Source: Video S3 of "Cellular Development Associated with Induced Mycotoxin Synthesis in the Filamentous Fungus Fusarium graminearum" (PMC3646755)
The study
The authors tag proteins linked to the making and export of trichothecene toxins with fluorescent proteins in the fungus F. graminearum, and image where they are in living cells grown in toxin-inducing (TBI) liquid medium.

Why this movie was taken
Tri12p is a predicted membrane transporter linked to toxin tolerance; earlier work placed it in the plasma membrane, in small vesicles (about 1 µm) and in larger vacuoles. An earlier test with an actin-depolymerizing drug led the authors to image actin directly. Strain PH-1Tri12::GFP/Lifeact::RFPA, 36 h in TBI medium, carries Tri12p::GFP (green) and Lifeact::RFP (red, binds F-actin). Live spinning disk confocal, one panel, green and red overlaid. Arrows A, B and C mark Tri12p::GFP organelles chosen by the authors. Clocks in seconds: upper right for GFP, lower left for RFP; 131 frames, about 0.45 s apart, about 59 s in all. Scale bar 10 µm.

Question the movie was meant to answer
How do Tri12p-labelled organelles behave over time, and what is their spatial relation, if any, to F-actin?

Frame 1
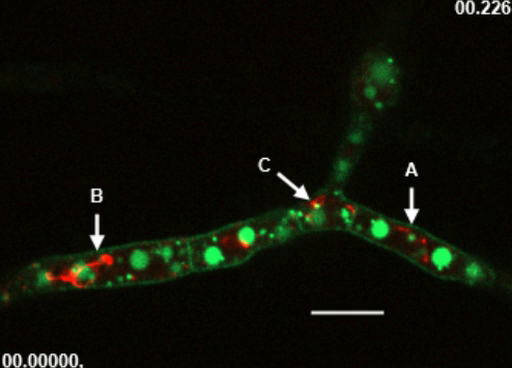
This Fusarium hypha is growing under conditions that induce trichothecenes, the toxins Tri12p is thought to help export or sequester. A membrane transporter like this is normally made at the ER and carried in vesicles to the plasma membrane or vacuole. In other filamentous fungi, microtubules carry much of the long-range traffic (PMC4148197), but Tri12p vesicle motility is reported to stop reversibly in latrunculin A, so F-actin matters here (PMC5794197). The movie asks how the organelles behave and whether F-actin accompanies them.

At the start, Tri12p::GFP outlines the cell periphery and three septa, consistent with plasma membrane: one between B and the next compartment, and two flanking the branch junction, with vesicle clusters beside both. It also marks vesicles of about 1 µm or less and rounded vacuoles of 2–3 µm. Several vacuoles glow throughout rather than as rims, so GFP has probably entered the lumen, perhaps through turnover of the transporter.

Lifeact shows F-actin concentrated in a few places. Near B, a thick cable ending in a knob joins a partial cage around a vacuole; another vacuole beyond that septum carries an actin cap. Vesicle A sits in line with a short filament and two actin spots, organelle C lies on an actin patch at the junction, and an actin arc meets the junction's far septum. One frame shows proximity only; whether actin moves, holds or remodels these organelles remains open.

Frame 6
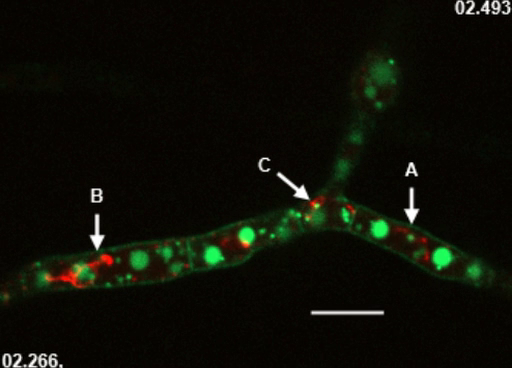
Two populations of Tri12p::GFP organelles are separating by mobility. The large vacuoles hold their places for these 2 s, while some small vesicles shift. At the base of the side branch, small vesicles that start beside the neck rearrange within about a second and one moves into the junction. By the end they are no longer distinct there, and they may have joined the nearby cluster or left the focal plane. No F-actin track is visible along their path. Transport on microtubules, which are unlabelled, or on actin too fine to see, or cytoplasmic jostling could each explain such short displacements.

F-actin is stable where it meets organelles. The cable and partial cage near B, the cap on the vacuole beyond the septum, and the patch under C all persist, so these contacts are more than momentary crossings. This fits tethering or slow remodelling, but does not prove attachment. Near A, the vesicle hardly moves and the filament beside it keeps its length and position, only dimming as the label bleaches, so A also looks held in place.

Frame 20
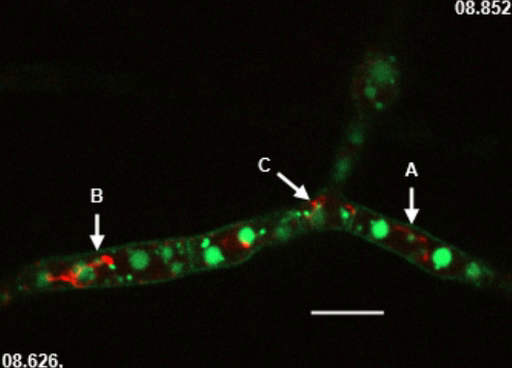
A Tri12p vesicle is travelling through the actin site at C. It enters from the branch neck at about 7.0 s, crosses the actin patch by 7.9 s and meets organelle C, which had rested there from the start. By 8.9 s one bright vesicle has continued past it toward the cluster at the neighbouring septum, and a dimmer one remains on the patch. If this is one vesicle, it covers about 4.7 µm in 1.8 s, or 2–3 µm/s, which is motor speed and too directed for jostling. The actin stays put while the vesicle passes, so the patch lies on a route.

Other vesicles gather at a vacuole, an encounter that could precede cargo delivery. In the compartment beyond the septum from B, vesicles appear between the two bright vacuoles at about 4–7 s. By 8 s a pair sits against the vacuole nearer the septum and is still distinct at 8.9 s, so this looks like docking without visible fusion.

Actin contacts elsewhere persist. The vacuole's cap and B's partial cage stay in place, and a vesicle touches the tip of B's actin hook at about 6 s and again from 8.4 s. Across the junction, a vesicle cluster shrinks to one main spot beside the lasting actin arc. A and its filament do not move.

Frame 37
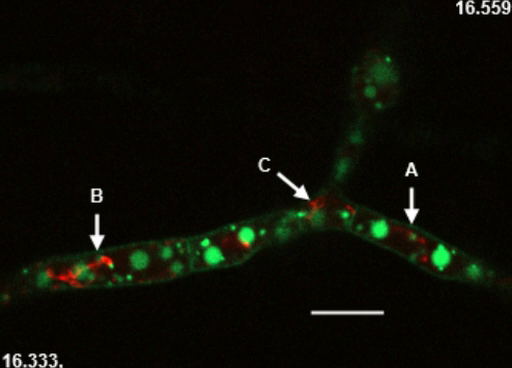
A Tri12p vesicle makes a round trip between a vacuole and the actin at A. It detaches from the bright vacuole's edge at about 11 s and runs alongside the actin spots and filament. By 12.5–12.9 s it reaches vesicle A, about 4 µm away, with a fastest step of 1.6 µm in 0.45 s. It stays there until 14.7 s, then retraces the route and is against the vacuole again by 16.1 s. Vesicle A itself does not move. Motor runs in both directions with a pause at an actin-rich site would fit. Since the route follows the actin, actin-based transport is possible, though unlabelled microtubules could share it.

At C, vesicles also pass in both directions. One leaves the patch for the branch neck at 11.1–11.6 s as another arrives from the septal cluster. The neck vesicle returns by 12.5 s, and a body leaves along the fine actin strand toward the septum by 13.4 s. No bright vesicle rests on the patch afterwards.

The pair beside the vacuole nearest B's septum moves about 2 µm to that septum by 12.9 s and is back by 15.2 s. I earlier read that contact as docking, but it now looks loose and temporary. The actin at B, C and the capped vacuole changes much less.

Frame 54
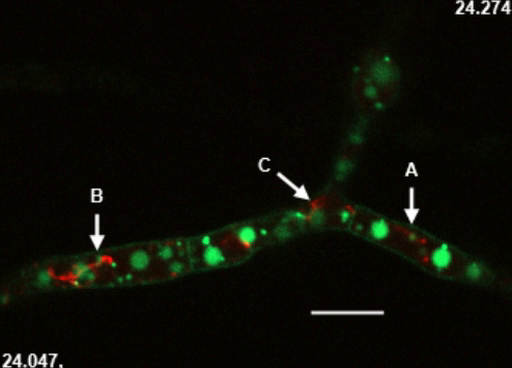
Tri12p vesicles are now mostly lingering at particular sites instead of travelling. The vesicle that returned to the bright vacuole beyond A stays as a bump on its edge. A second one passes the lower actin spot at about 20–21 s, meets the same vacuole by 21.5 s and fades by 24 s, through fusion or loss of focus. Beyond the septum from B, the vesicle pair stays within about 2–3 µm of the vacuole, changing from elongated to paired to one compact spot by 22.9–24.3 s. A faint GFP bridge sometimes links it to the vacuole, perhaps a membrane tether or an unresolved small vesicle. That vacuole keeps its size, so the association looks more durable than "loose and temporary" implied.

At B, a vesicle repeatedly appears at the tip of the actin hook, spreads along its underside at 20–21.6 s, is hardly visible at 22.9 s, and is back at 24.3 s. A second spot touches the cable briefly, near 17.9 s. The cable barely moves, while the cage's far arm swings away from a dim vacuole and lengthens by about 20.6 s, so actin here holds its ground at one end and remodels at the other. Motion through focus could explain the vesicle's disappearance. Vesicles also remain beside actin at C and across the junction.

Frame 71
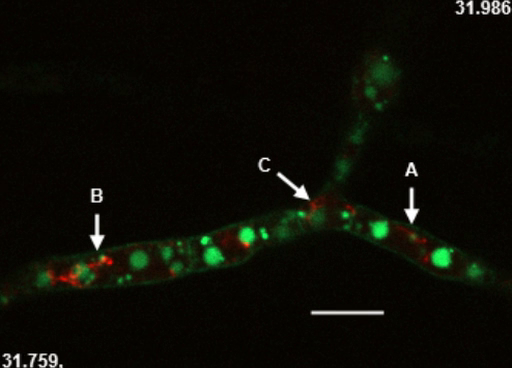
The actin at C lies on a two-way vesicle route between the neighbouring septum and the branch neck. A vesicle leaves the septal cluster at 24.7 s, reaches the near edge of the actin patch at 25.6 s and is back at the cluster by 26.5 s. Another then comes in from the neck at 27.4 s, crosses the patch at 28.8–29.3 s, follows the fine actin strand and merges with the septal cluster by 30.6 s. That is about 5.5 µm in 2.7 s, a steady 2 µm/s with no reversal, while the actin stays put. Such a run needs a motor. The path overlaps actin for only part of its length, so myosin on actin and unlabelled microtubules both remain possible.

The actin-capped vacuole may be releasing a vesicle. At 25.6 s a GFP protrusion reaches from its edge; by 26.1–27.0 s two vesicles lie there where one had been, and the pair persists to 32 s. Budding or detachment of a docked vesicle would both explain this. It happens away from the cap, so the cap is not visibly driving it. At B, the vesicle at the hook's tip lasts until 29.7 s and is then no longer distinct, while GFP has appeared on the hook's shoulder.

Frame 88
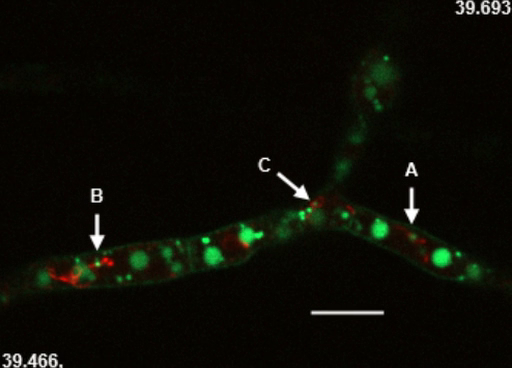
At B, a Tri12p vesicle appears to slide along an actin structure. It sits on the hook's shoulder until about 35.6 s, shifts down to the hook's base at 36.5–37.0 s and settles on the cable by 39 s, about 1.8 µm in 3.6 s, far slower than the runs at C. The hook itself hardly moves. If this is one vesicle, it stays in contact with actin while changing place, as slow myosin movement or a loose tether would allow.

Vesicles beside the actin-capped vacuole are reattaching, so the possible release I described earlier now looks more like reversible docking. The pair touches the vacuole at about 37 s and by 38.3 s forms a short GFP arm continuous with its edge. Another vesicle meets the opposite edge between 38 and 39.7 s. The vacuole does not visibly grow, so lumen mixing is not shown. Both contacts lie away from the actin cap, which stays put.

At C, a vesicle waits just short of the patch from 32.4 s and is back at the septal cluster by 35.6 s; at 39.7 s another moves out onto the actin strand. Beyond A, a vesicle moves along the cell edge past the bright vacuole and back at 34–37 s with no visible actin track, so not every run follows detectable F-actin.

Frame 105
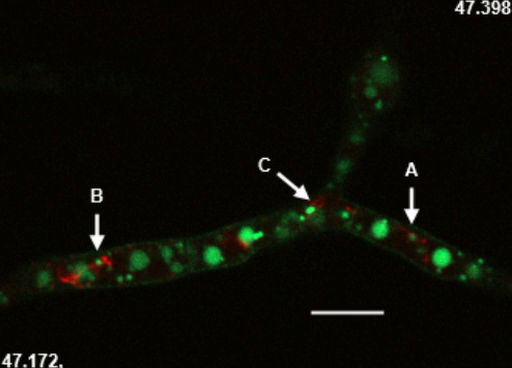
Tri12p vesicles now stay at contact sites instead of only visiting. At C, two or three remain along the near edge of the actin patch for the whole interval; by 46–47.4 s the leading ones form one elongated body against the actin, with a smaller spot behind. They could be clustering or fusing, but spots this close cannot be resolved. At B, a bright vesicle stays on the cable at the base of the hook throughout, and a second lies at or just off the hook's tip from about 41 to 45.6 s. Both long stays strengthen the case for local retention by actin. The cage's far arm shortens at the end, through remodelling or tilting out of focus.

The actin-capped vacuole keeps its GFP contact throughout. The arm shrinks to one rounded body by about 42–46 s, then lengthens again by 47.4 s. With no lasting absorption into the vacuole, stable tethering is likelier than rapid fusion.

Near B's septum, the vesicle dims from 44.7 s and is gone by 46 s, more like drifting out of focus than moving away. Beyond A, a vesicle shuttles back and forth by about 1.8 µm along the cell edge at 40–47 s with no visible actin, as opposing motors on a microtubule would allow.

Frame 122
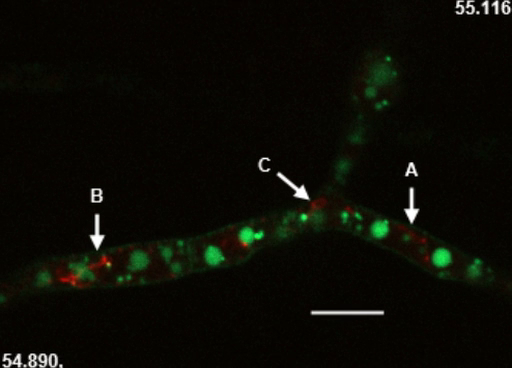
The actin site at C holds Tri12p vesicles only temporarily, so the longer stay I described earlier was not stable capture. A bright vesicle moves onto the patch at 48.8 s, is back at its near edge by 50.1 s and joins the waiting smaller spot by 51.0 s. The combined spot then hardly moves and is about a third brighter than the smaller one was, so the vesicle most likely came to rest there, with or without fusion. A fine actin strand runs from the patch toward this resting place, so filaments may guide or tether vesicles here.

At B, the vesicle on the cable shifts back to the hook's shoulder at 48–50 s, dimming as it goes, which reverses its earlier slide. Another vesicle is at the hook's tip from 51.9 s and stays to the end, again at a nearly stationary actin structure.

Near B's septum, a vesicle touches the vacuole's edge at 48.3–49.2 s, then dims but stays faintly visible until about 53 s. Moving out of focus explains this better than fusion, and probably the earlier loss too. The capped vacuole's arm breaks into a compact lobed body, almost separate by 55.1 s, while the vacuole keeps its size, which favours reversible tethering.

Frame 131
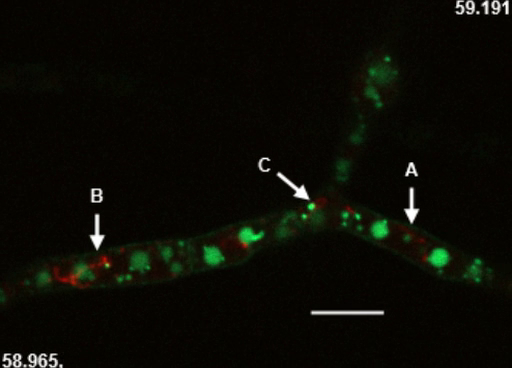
The branch junction works as a busy vesicle route, and the actin there stays put while traffic passes. At C, a vesicle splits from the resting spot by the septum at 56.0 s, reaches the actin patch at 56.5 s, its far side at 56.9–57.4 s and the branch neck at 57.8 s, then is no longer distinct. This run covers about 5 µm in 1.8 s, or 2.8 µm/s, in the direction opposite to earlier runs into the cluster. A second vesicle leaves the same spot at 58.7 s and is on the patch at 59.2 s. Two departures from one spot suggest that vesicles had gathered there without fusing permanently. The speed shows motor transport. Part of the path runs along actin, and Tri12p vesicle motility is reported to be latrunculin-sensitive (PMC5794197), so a role for actin in the movement itself is not excluded; the motor and track are not labelled.

The capped vacuole's arm looks nearly detached at 56.0–56.5 s, then continuous again to 59.2 s, favouring reversible tethering. At B, a vesicle remains at the hook's tip while the cage's far arm lengthens again, so its earlier shortening was reversible. Overall, Tri12p vesicles rest beside actin and run past it, while the actin itself does not travel with them.

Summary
Tri12p, a predicted toxin transporter, occupies three membrane pools in this hypha: plasma membrane and septa, mobile vesicles of about 1 µm or less, and vacuoles of 2–3 µm. The vacuoles barely move in 59 s, while vesicles alternate between lingering and fast directed runs of 4–5.5 µm at about 2–3 µm/s. At C, vesicles repeatedly shuttle between a septal cluster and the branch neck, inward at 7.0–8.9 and 27.4–30.6 s and outward at 56.0–57.8 s. Near A, one makes a round trip from a vacuole to the actin and back (11–16 s). Beside the actin-capped vacuole, a pair present from about 26 s becomes a GFP arm by 38.3 s, which shortens, lengthens and nearly detaches without visible vacuole growth, so tethering is likelier than completed fusion.

F-actin forms a cable, hook and partial cage at B, a vacuole cap, an arc at a septum, short filaments at A, and a patch with a fine strand at C. These structures remodel slightly, and all dim as the label bleaches, but they stay in place while vesicles rest on them or pass. Actin probably holds vesicles locally; it may also take part in moving them.

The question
The movie answers partly. It clearly shows stationary vacuoles and intermittently mobile vesicles that repeatedly meet vacuoles and F-actin. Organelle C rests on actin until about 8 s. Vesicles at B stay on the cable (38–48 s) and at the hook's tip (51.9–59.2 s), and one seems to slide between hook and cable (36–39 s and back at 48–50 s). Runs at A and C follow visible actin for part of their length. Most small vesicles at any moment lie away from bright actin, and one beyond A shuttles with no actin visible, so the relation is local and selective.

No actin structure travels with a vesicle here. In another recording of this strain (Video S4), an actin ring shifts with a vesicle at its edge. Other authors report that latrunculin A reversibly stops Tri12p vesicle movement (PMC5794197), so microtubules should not be assumed to carry all of it. Single-plane imaging cannot separate contact from overlap, or fusion from loss of focus, and this movie alone cannot show that actin is needed.

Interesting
1. The capped vacuole keeps actin on one side while vesicles attach elsewhere (38–59 s). Actin may mark a vacuole domain or exclude docking there. Confidence is low, from one vacuole. Three-dimensional imaging of many capped vacuoles, with a fusion-protein marker and acute latrunculin treatment, would test this.

2. Vesicles at C run both ways over the same few micrometres, pausing beside a septum and crossing the actin. The two-way traffic is clear; its track is not. Opposing motors on a microtubule, as for early endosomes in other fungi (PMC4148197), or myosin on oppositely oriented actin filaments would both fit. Imaging tubulin with Lifeact, and comparing acute benomyl with latrunculin, would separate them.

3. Small spots become more numerous between 32 s and 59 s around the dim vacuole beyond A and in the rounded part of the side branch (about two to four in each), but not across the junction. Near the dim vacuole, part of this rise follows an earlier dip. Vesicles could be gathering or budding, or the vacuole fragmenting. Confidence is low because focus may have shifted and light stress is possible. Low-light volume imaging with a vacuole-membrane marker would test this.

